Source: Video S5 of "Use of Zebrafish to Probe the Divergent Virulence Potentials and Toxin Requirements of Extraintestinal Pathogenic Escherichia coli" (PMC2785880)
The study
The authors inject different E. coli strains into zebrafish embryos 48 h after fertilization, either into the pericardial cavity (the fluid-filled sac around the heart; localized infection model) or into the blood (systemic infection model), and follow the bacteria, the host's phagocytes and host survival.

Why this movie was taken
It is the example of a blood infection. A live embryo was injected via the circulation valley, ventral to the yolk sac, with CFT073, a human pyelonephritis isolate. The bacteria carry pGEN-GFP(LVA), which constitutively makes a short-lived GFP (half-life about 40 min), so green is meant to mark live or recently live bacteria; phagocytes are not labelled. Filmed with a camera on a stereomicroscope as successive clips, not one continuous time-lapse. Printed labels give the time (hpi, hours post-inoculation) and lighting; the first frame reads "12 hpi: Oblique light/ GFP". The last frame has no label. Dose for this embryo, frame interval and scale are not stated.

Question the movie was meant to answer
Where is bacterial GFP signal seen in the embryo after injection into the blood, and what state is the embryo in?

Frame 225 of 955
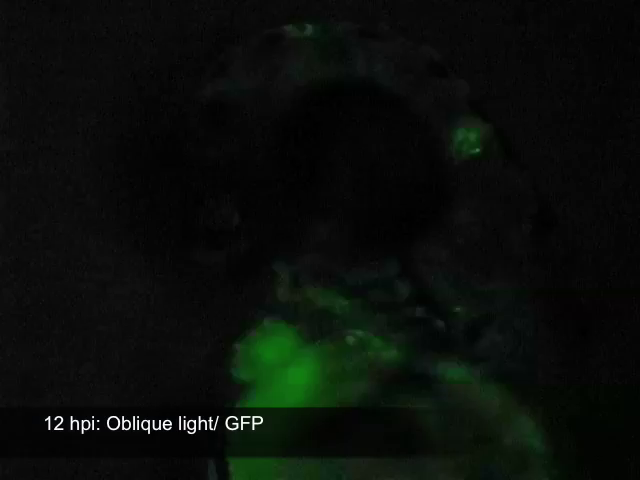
This is a zebrafish embryo about 60 hours after fertilization, carrying CFT073 that was put into its blood 12 hours earlier. Its heart is beating: in the oblique-light view just before this frame, pink blood fills and leaves the heart once every 15 to 16 frames, about the rhythm of the study's uninfected 48-hour embryo if frame rates match. Blood returns across the yolk through the circulation valley to the heart, so bacteria injected there should be carried body-wide. Defence rests on innate immunity, mainly macrophages and neutrophils, since adaptive immunity has not matured. The experiment asks whether these cells clear the bacteria or the bacteria outgrow them, and what becomes of the host.

The bacteria are established at several sites. GFP is strongest in two merging lobes below the dark eye, which overlie the blood-filled heart and its inflow seen in oblique light, so the bacteria are probably in blood inside the heart rather than only in pericardial fluid. A compact, speckled cluster sits behind the eye, with weaker patches between eye and yolk; these could be bacteria in small vessels, in tissue or inside unlabelled phagocytes. The faint patch on top of the head lies on yellow pigment cells, so it may be pigment autofluorescence. Twelve hours spans about 18 GFP half-lives, so the signal must come from recent synthesis, though yolk autofluorescence may add to the dim haze.

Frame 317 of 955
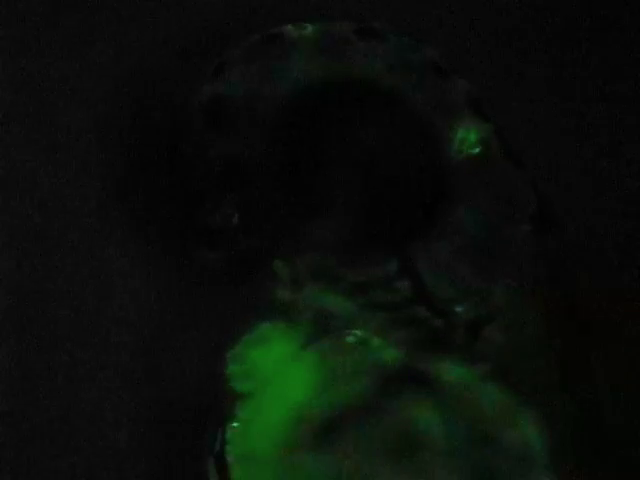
The heart is beating steadily and pumping bacteria-laden blood from chamber to chamber. Through this 12 hpi clip the GFP-bright pool runs through the same cycle about six times, once every 15 to 16 frames: as the inner lobe beside the yolk loses brightness, the outer lobe fills and rounds up, then the outer lobe shrinks while the inner lobe slowly brightens again. The two lobes change in opposite phase while the total GFP of the pool varies by less than a tenth and the head stays put. That is how an inflow chamber, probably the atrium, filling and emptying into the ventricle should look; a focus change or slow drift of pericardial fluid would not repeat in this way. The pace matches the beat seen in oblique light just before.

With the caption gone, the pool can be seen continuing down the front of the yolk, along the path of blood returning to the heart, which favours bacteria in the inflow. The head cluster keeps its place and brightness, so its bacteria are probably lodged in a vessel, tissue or phagocytes rather than circulating freely. Nothing here shows growth or clearance, as expected of a clip lasting only a handful of heartbeats. The beat alone does not show how much blood reaches the body.

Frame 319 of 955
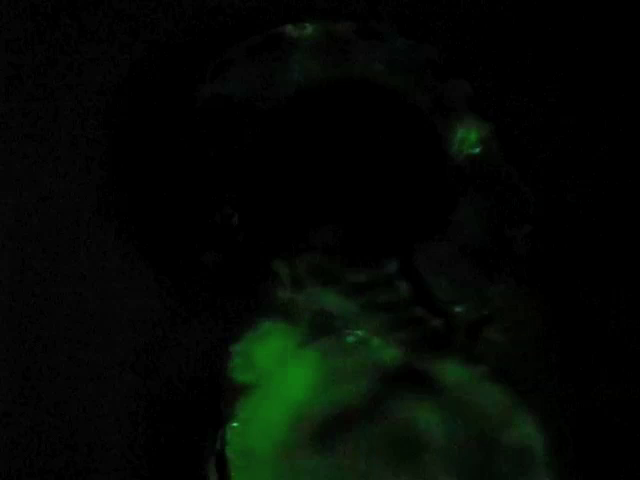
The heart is partway through a beat: its outer chamber, probably the ventricle, is emptying while the inner one refills. Over just two frames, the outer lobe of the GFP-bright pool narrows and dims and its notch deepens, so the two lobes stand apart again, while the inner lobe beside the yolk brightens slightly. The head cluster and the bright specks beside the yolk stay in place. This is the same phase that followed each earlier filling of the outer lobe, so it belongs to the regular cycle rather than to a focus change or movement of the whole embryo.

A contracting chamber squeezes out its blood and draws in its walls, and bacteria in that blood move with it. The background darkens abruptly because the clip starts to fade, which may exaggerate the narrowing. The change is far too quick for bacterial growth or killing by phagocytes, and two frames say nothing about whether blood reaches the rest of the body.

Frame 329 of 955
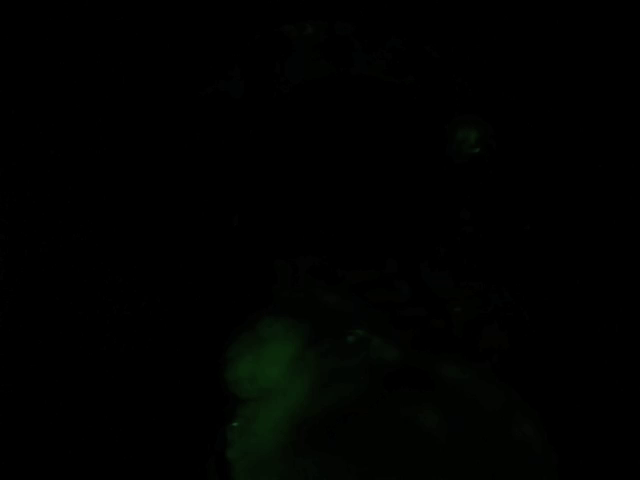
The heart goes through the next phase of its beat, passing bacteria-laden blood from one chamber to the next. As the outer GFP-bright lobe rounds up and bulges away from the body, the inner part beside the yolk narrows and loses its relative brightness. The peak signal moves from the inner part to the outer lobe, while the head cluster and the specks near the yolk stay put.

This exchange comes on time, one beat interval after the last filling of the outer lobe, and fits the atrium emptying as the ventricle fills, although the chambers are identified only by position and order. It supports bacteria within the heart's blood; infected pericardial fluid would surround the chambers rather than trade brightness between them. Onward flow into the body is not shown here.

The bacteria are not being cleared: every site dims together as the clip fades out, far faster than a 40-minute GFP half-life could explain. The slight darkening noted earlier was the start of this fade.

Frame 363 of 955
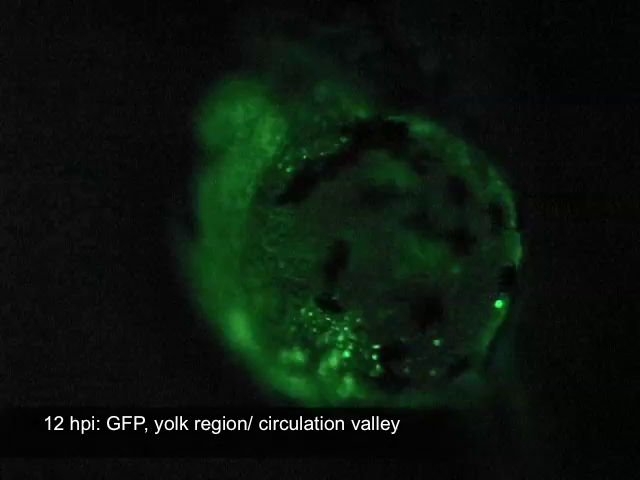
The bacteria occupy much of the blood's return route over the yolk, not just the heart. This second 12 hpi clip shows the yolk region, so it adds coverage rather than time, and the bacteria have not spread between clips. A broad, diffuse GFP band runs from the rounded lobe at the heart end along the edge of the yolk, matching the labelled circulation valley. Its reach strengthens the case for bacteria in blood, though an infected, swollen pericardial space could contribute.

At the far end of the band, the even signal breaks into dozens of bright points and larger clumps, with a few isolated points elsewhere on the yolk. These are probably dense groups of bacteria, either microcolonies or bacteria taken up by phagocytes, which patrol the yolk at this age in other work. As this is the injection route, local growth from the inoculum is also plausible. Dark patches over the yolk are probably pigment cells blocking the signal, not bacteria-free areas.

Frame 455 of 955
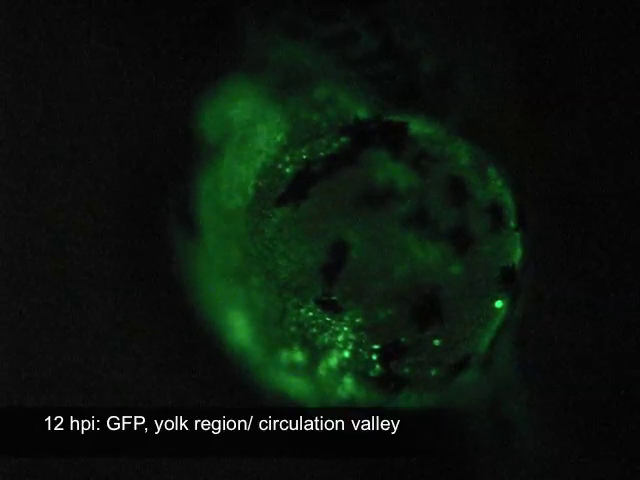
Blood is moving across the yolk, driven by a regularly beating heart. At the heart end, the rounded outer lobe and the column beside the yolk brighten in turn, in opposite phase, about every 15 frames, as two chambers passing bacteria-laden blood would. In the strip of yolk between the heart end and the speckled cluster, fine streaks and dots drift toward the outer band, and the strip's overall glow flickers faintly with the heartbeat, while the yolk farther from the heart and the pigment cells stay still. Passing blood cells, free bacteria or both would do this. The drift fits blood crossing the yolk to join its return channel; the blurred signal does not allow a reliable speed.

The bright points and clumps hold their positions, so these bacteria are lodged or inside slow-moving or stationary phagocytes, not carried by flow. Nothing shows growth or clearance.

The broad outer band looks smooth, but its brightness also pulses very slightly with the heartbeat along much of its length. With blood streaming toward it, this favours bacteria-laden blood in the circulation valley, seen out of focus, over a standing pool of infected pericardial fluid, though some fluid beside it cannot be excluded.

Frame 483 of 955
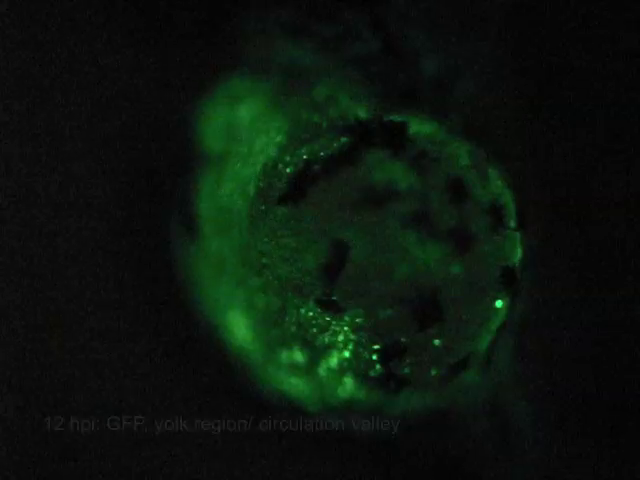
The heart is still beating and moving bacteria-laden blood. At the heart end, the brightest GFP passes from the column beside the yolk to the rounded outer lobe and back for about two more beats, at the same interval of about 15 frames, while the yolk margin and pigment cells stay put. The steady rhythm shows no slowing across this 12 hpi clip.

In the strip of yolk next to the band, the fine grain is still rearranging and looks streaked, consistent with the drift toward the outer band seen earlier in the clip; this stretch is too short to measure that again.

The bright points and clumps in the circulation valley neither move nor multiply visibly, so these bacteria remain lodged or held in phagocytes. That says nothing about long-term growth or killing, because the whole clip covers only about eight beats. The outer band keeps its shape, as a channel of returning blood seen out of focus would, although infected pericardial fluid may contribute to it.

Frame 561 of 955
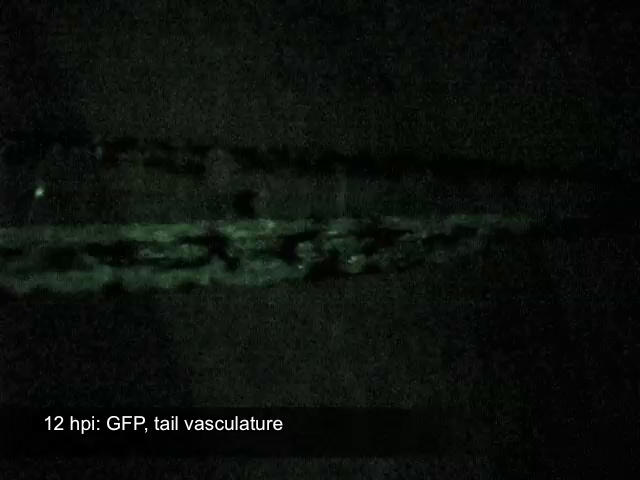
The bacteria have reached the far end of the circulation: this third 12 hpi clip shows GFP along the tail vessels, far from the injection site. Two roughly parallel GFP bands converge toward the tail tip with patchy signal between them, fitting the caudal artery above and the caudal vein and its plexus below. Blood flow must have carried bacteria here at some point since injection, which answers the earlier doubt about onward spread, though one frame cannot show that blood is moving now.

Small brighter clumps sit between the bands. At this age that region houses the caudal haematopoietic tissue, rich in macrophages and neutrophils in other work, so these may be bacteria caught by phagocytes or lodged in the plexus. One bright point lies outside the bands, nearer the back, perhaps in a small intersegmental vessel or tissue.

The signal is weak, so tissue autofluorescence may contribute, and its dimness cannot be read as fewer bacteria because exposure may differ. Dark gaps are probably pigment cells.

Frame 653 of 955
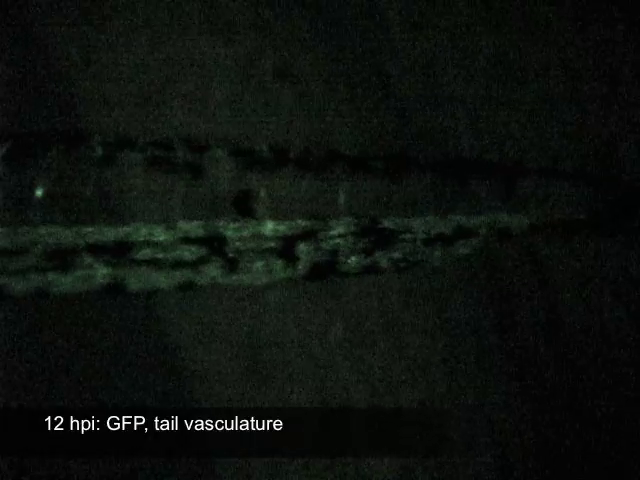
Blood is flowing through the tail, carrying bacteria out along the caudal artery and back along the vein. The mottling in the upper band travels toward the tail tip, and the mottling in the lower band travels back toward the trunk, while the pigment gaps and the tail outline stay fixed. Two neighbouring bands moving in opposite directions are what artery and vein should do, and noise or compression would not produce it. The arterial patches surge forward in step with a beat of about 16 frames, the rhythm of the heart at this time, and cover roughly two and a half tail segments per beat; the venous return is somewhat slower. The moving patches may be groups of bacteria or unlabelled blood cells interrupting the glow of dispersed bacteria. The infected embryo therefore still has a working circulation at 12 hpi.

Other bacteria appear lodged. The bright point nearer the back never moves, and a second spot persists on the upper band, close to a faint thin upright line that is probably an intersegmental vessel. These could be microcolonies or bacteria held by phagocytes.

Several small clumps between the bands brighten and fade, so my earlier suggestion that they were trapped there is less secure. The overall GFP pattern shows no net spread or clearance.

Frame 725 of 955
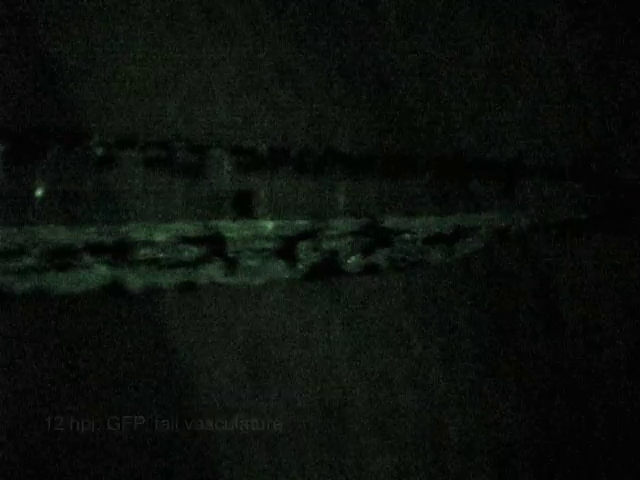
Bacteria-laden blood keeps circulating through the tail. The mottling still runs toward the tail tip in the artery and back toward the trunk in the vein, at the same pace as before, and the arterial flow still pulses with the heartbeat, so the circulation does not falter during this clip. GFP fills the artery and the vein with its plexus, with no net spread, growth or clearance, as expected when only about ten beats have passed in the whole clip. Near the tail tip the artery's pattern is too faint and too static to show flow there.

The point nearer the back and the spot on the artery persist throughout while blood streams past, which supports lodged bacteria or bacteria held in phagocytes. A small spot within the plexus nearer the tail tip is also present at the start and end, so some trapping there remains plausible, although most clumps between the bands still come and go. The slight final dimming coincides with the caption fading, so it is not evidence of bacterial death.

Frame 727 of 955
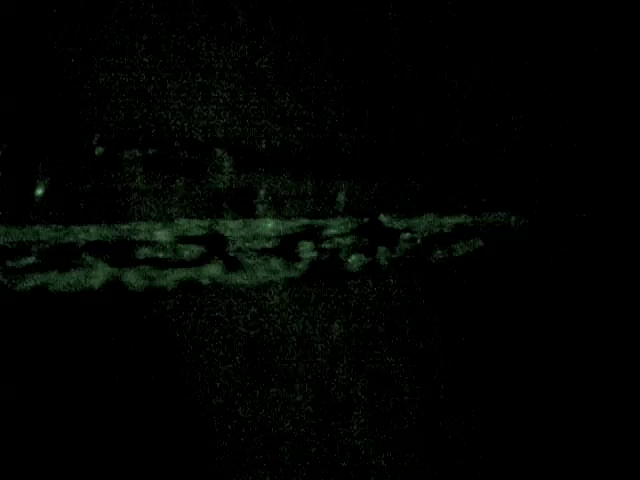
The bacteria stay where they were in the tail vessels. The sudden loss of haze comes from the clip's fade-out, which darkens the background more than the GFP-bright vessels, so it shows neither clearance nor growth. The point nearer the back, the spot on the artery and the small spot in the plexus toward the tail tip all persist, consistent with lodged bacteria or bacteria held in phagocytes.

Against the darker tissue, several faint upright streaks rise from the artery toward the back, at least two of them where faint lines were already visible. They are probably intersegmental vessels, suggesting that bacteria have also entered these fine branches, although the signal is near noise level and could include autofluorescence. Between artery and vein, GFP forms rounded patches separated by dark gaps. Some of what I called clumps may therefore be bacteria-filled loops of the venous plexus seen between pigment cells, rather than trapped bacteria. Flow cannot be judged across this fade.

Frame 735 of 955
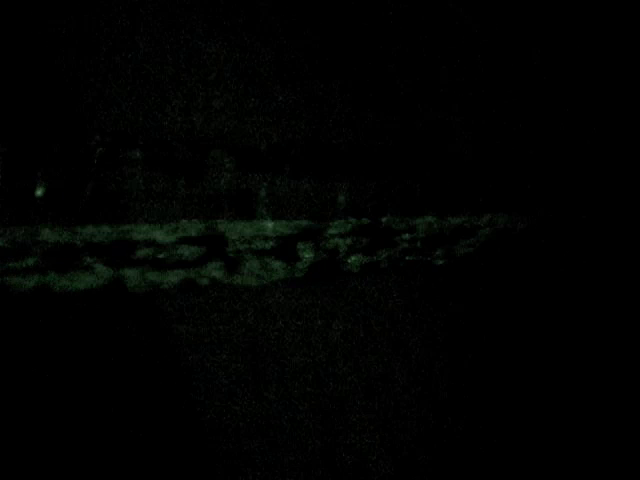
The bacteria have not visibly spread or been cleared; the tail clip simply keeps fading to black, and every GFP site dims together. The artery, the vein and the patches between them keep their layout down to the dark gaps. This supports reading those patches as bacteria-laden channels of the venous plexus, partly hidden by pigment cells, rather than mostly trapped clumps.

The bright spot on the artery persists at the foot of a thin upright streak, so these bacteria are probably lodged where an intersegmental vessel branches off, or held there by a phagocyte. That streak and a fainter one nearer the tail tip survive the fade, but the broader upright patches toward the trunk sink almost into noise. I should therefore limit the earlier intersegmental reading to the thin streaks, since the broad patches may be autofluorescent muscle. The point nearer the back also stays fixed. Small brightness shifts within the bands are no larger than flicker, so blood flow cannot be judged here.

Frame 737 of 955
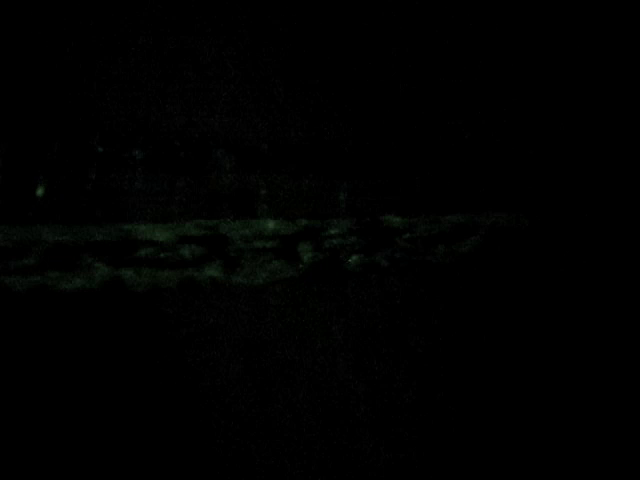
The bacteria have not visibly moved, multiplied or been cleared. The tail clip is two frames further into its fade to black, and GFP in the artery, the vein and the plexus channels between them dims together with its layout intact.

As weaker signal drops out, the point nearer the back and the spot on the artery still stand out from their surroundings. This fits dense, lodged bacteria, as a microcolony or inside a phagocyte, better than dilute bacteria in passing blood. The artery and vein now look more uneven along their length, but a fade exaggerates small differences in brightness, so this does not show bacteria clumping or blood stalling.

The thin upright streaks above the artery are now barely above noise and their tint matches the vessels poorly, so my reading of bacteria inside intersegmental vessels is weaker: scattered light or autofluorescence could explain them. Blood flow cannot be judged here.

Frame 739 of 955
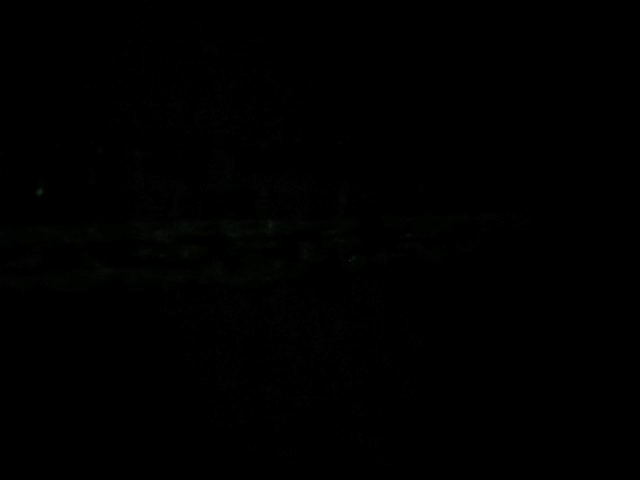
The bacteria have not visibly changed; the tail clip is almost black, and two frames are far too short for growth, killing or decay of the GFP. What remains is a ranking of the brightest sites. The point nearer the back outlasts everything else, and the spot on the artery and a small spot in the plexus toward the tail tip still stand out from the vessels around them. All three were noted before the fade, so they are probably dense, lodged groups of bacteria, either microcolonies or bacteria inside phagocytes, while the artery and vein hold a more dilute population.

The upright streaks above the artery now have no more GFP tint than the surrounding tissue, so I would no longer count them as evidence of bacteria in intersegmental vessels, though signal this weak cannot exclude it. The blocky breaks along the artery and vein are compression, not clots or stalled blood, and flow cannot be judged.

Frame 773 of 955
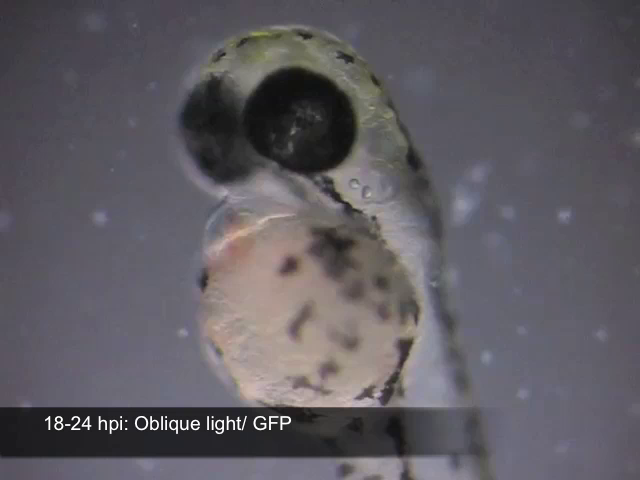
The infected embryo has reached about 66 to 72 hours after fertilization, and its body is still largely intact after another 6 to 12 hours of infection. The eyes, ear vesicle with its two otoliths, pigment cells and rounded yolk keep their form, with no obvious widespread opacity or breakdown of the kind long-dead tissue shows. That does not prove survival, since one frame cannot show a heartbeat and a heart can stop well before tissue breaks down.

A reddish patch lies where the yolk meets the heart, probably haemoglobin-rich blood in the inflow. This could be normal return or blood pooling as circulation weakens. The clear space around the heart looks modest, so there is no badly swollen pericardial sac, at least in this view.

Oblique light swamps GFP, so its absence does not mean clearance. The yellow-green on top of the head is probably xanthophore pigment, where the faint head-top glow was seen at 12 hpi.

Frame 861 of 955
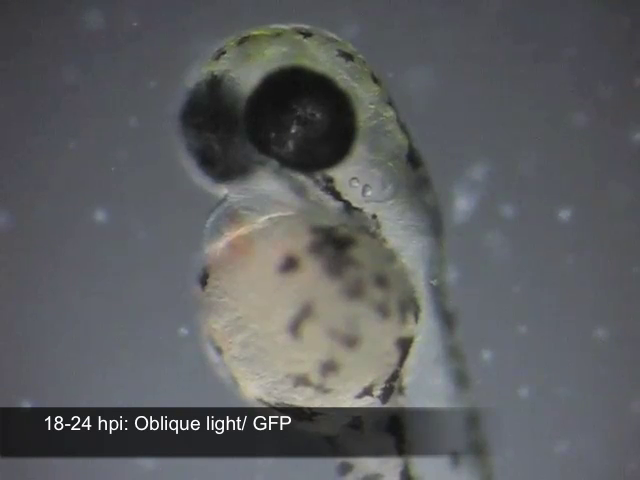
The heart no longer shows a detectable beat 18 to 24 hours into the infection. The haemoglobin-tinted patch where yolk meets heart, the clear sac beside it and the bright margin between them stay still through the clip, changing no more than the yolk or the head does. At 12 hpi the same heart, in the same kind of light, would have gone through five beats in this time with plainly moving walls and blood. Blood in the inflow is therefore probably pooled and stagnant. The heart has either stopped or beats too weakly, or too slowly, to show in so short a clip.

This changes the likely state of the host: a body that still looks intact may already be dead or dying. In later work with bloodstream infection at this age, CFT073 killed most embryos within 24 hours, with death defined as loss of heart contraction and blood flow (PMC4894679). A longer recording would be needed to call it here.

The body shows no new swelling, opacity or tissue breakdown. The embryo does not twitch, but it may be anaesthetised. The overall tint drifts with the camera, so the paler yolk and slight colour changes of the blood are not physiological. Bacterial load still cannot be judged under this light.

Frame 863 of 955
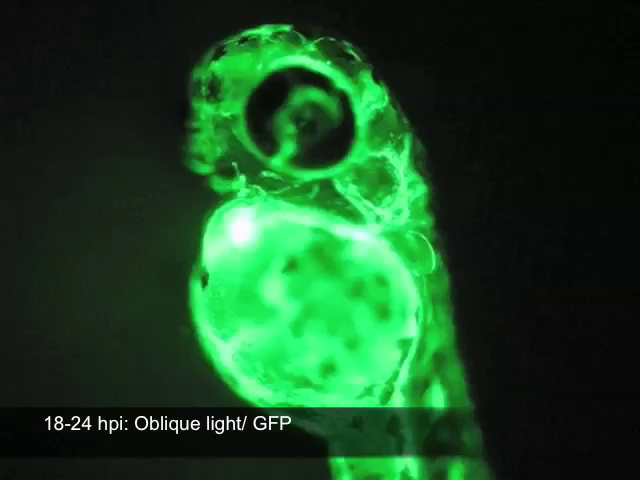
The bacteria are now probably throughout the head's circulation, evidence that the infection has progressed since 12 hpi. The abrupt change is only a switch to fluorescence: the embryo's outline and yolk pigment cells match, so GFP can be placed directly on its anatomy. The brightest, saturated spot overlies the haemoglobin-tinted patch at the heart end of the yolk, strengthening the case for bacteria in blood held at the heart's inflow. Fine branching GFP lines around the ear, jaw and head top look like vessels. The ring inside the eye, with its stalk, may be ocular vessels, since vessels attach to the lens by about 2.5 days in other work (PMC2169232), though reflection off the lens is possible. The ear's interior is dimmer than its surroundings, as expected if bacteria remain mainly vascular.

Bacterial growth outpacing phagocyte killing would explain this reach. Ordinary autofluorescence probably does not account for most of it: an embryo of the same study infected in the pericardial sac shows an almost dark head at this time. Exposure may differ, however, and yolk and skin contribute some glow, so load cannot be measured. Heartbeat cannot be judged across this switch.

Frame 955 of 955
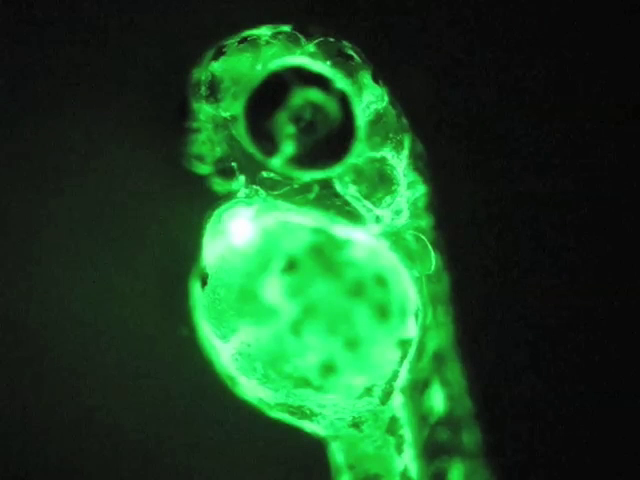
The infection stays in place through this fluorescence clip, and the heart again shows no detectable beat. GFP at the heart end of the yolk, in the fine branching lines around ear and jaw, and along the yolk margin neither moves nor visibly grows or fades. At 12 hpi bacteria-laden blood swung between two chambers every 15 to 16 frames; here, over a stretch that should hold more than five such beats, neither the saturated spot's unsaturated surroundings nor the nearby yolk margin pulses. Saturation could hide change in the centre, but the stillness agrees with the oblique-light clip, so the heart has probably stopped or nearly stopped and the bacteria sit in stagnant blood. Earlier circulation could have delivered them to these vessels; later growth in place would add to it.

With the caption gone, GFP can be followed under the yolk, where it looks grainy between dark pigment cells, and onto the yolk extension. This probably includes bacteria in the circulation valley, plus yolk autofluorescence. The arc behind the yolk outlines the pectoral fin: either bacteria in its marginal vessel or glow from its skin edge.

Overall, bacteria appear widespread in an embryo whose body is still intact but whose circulation has probably failed.

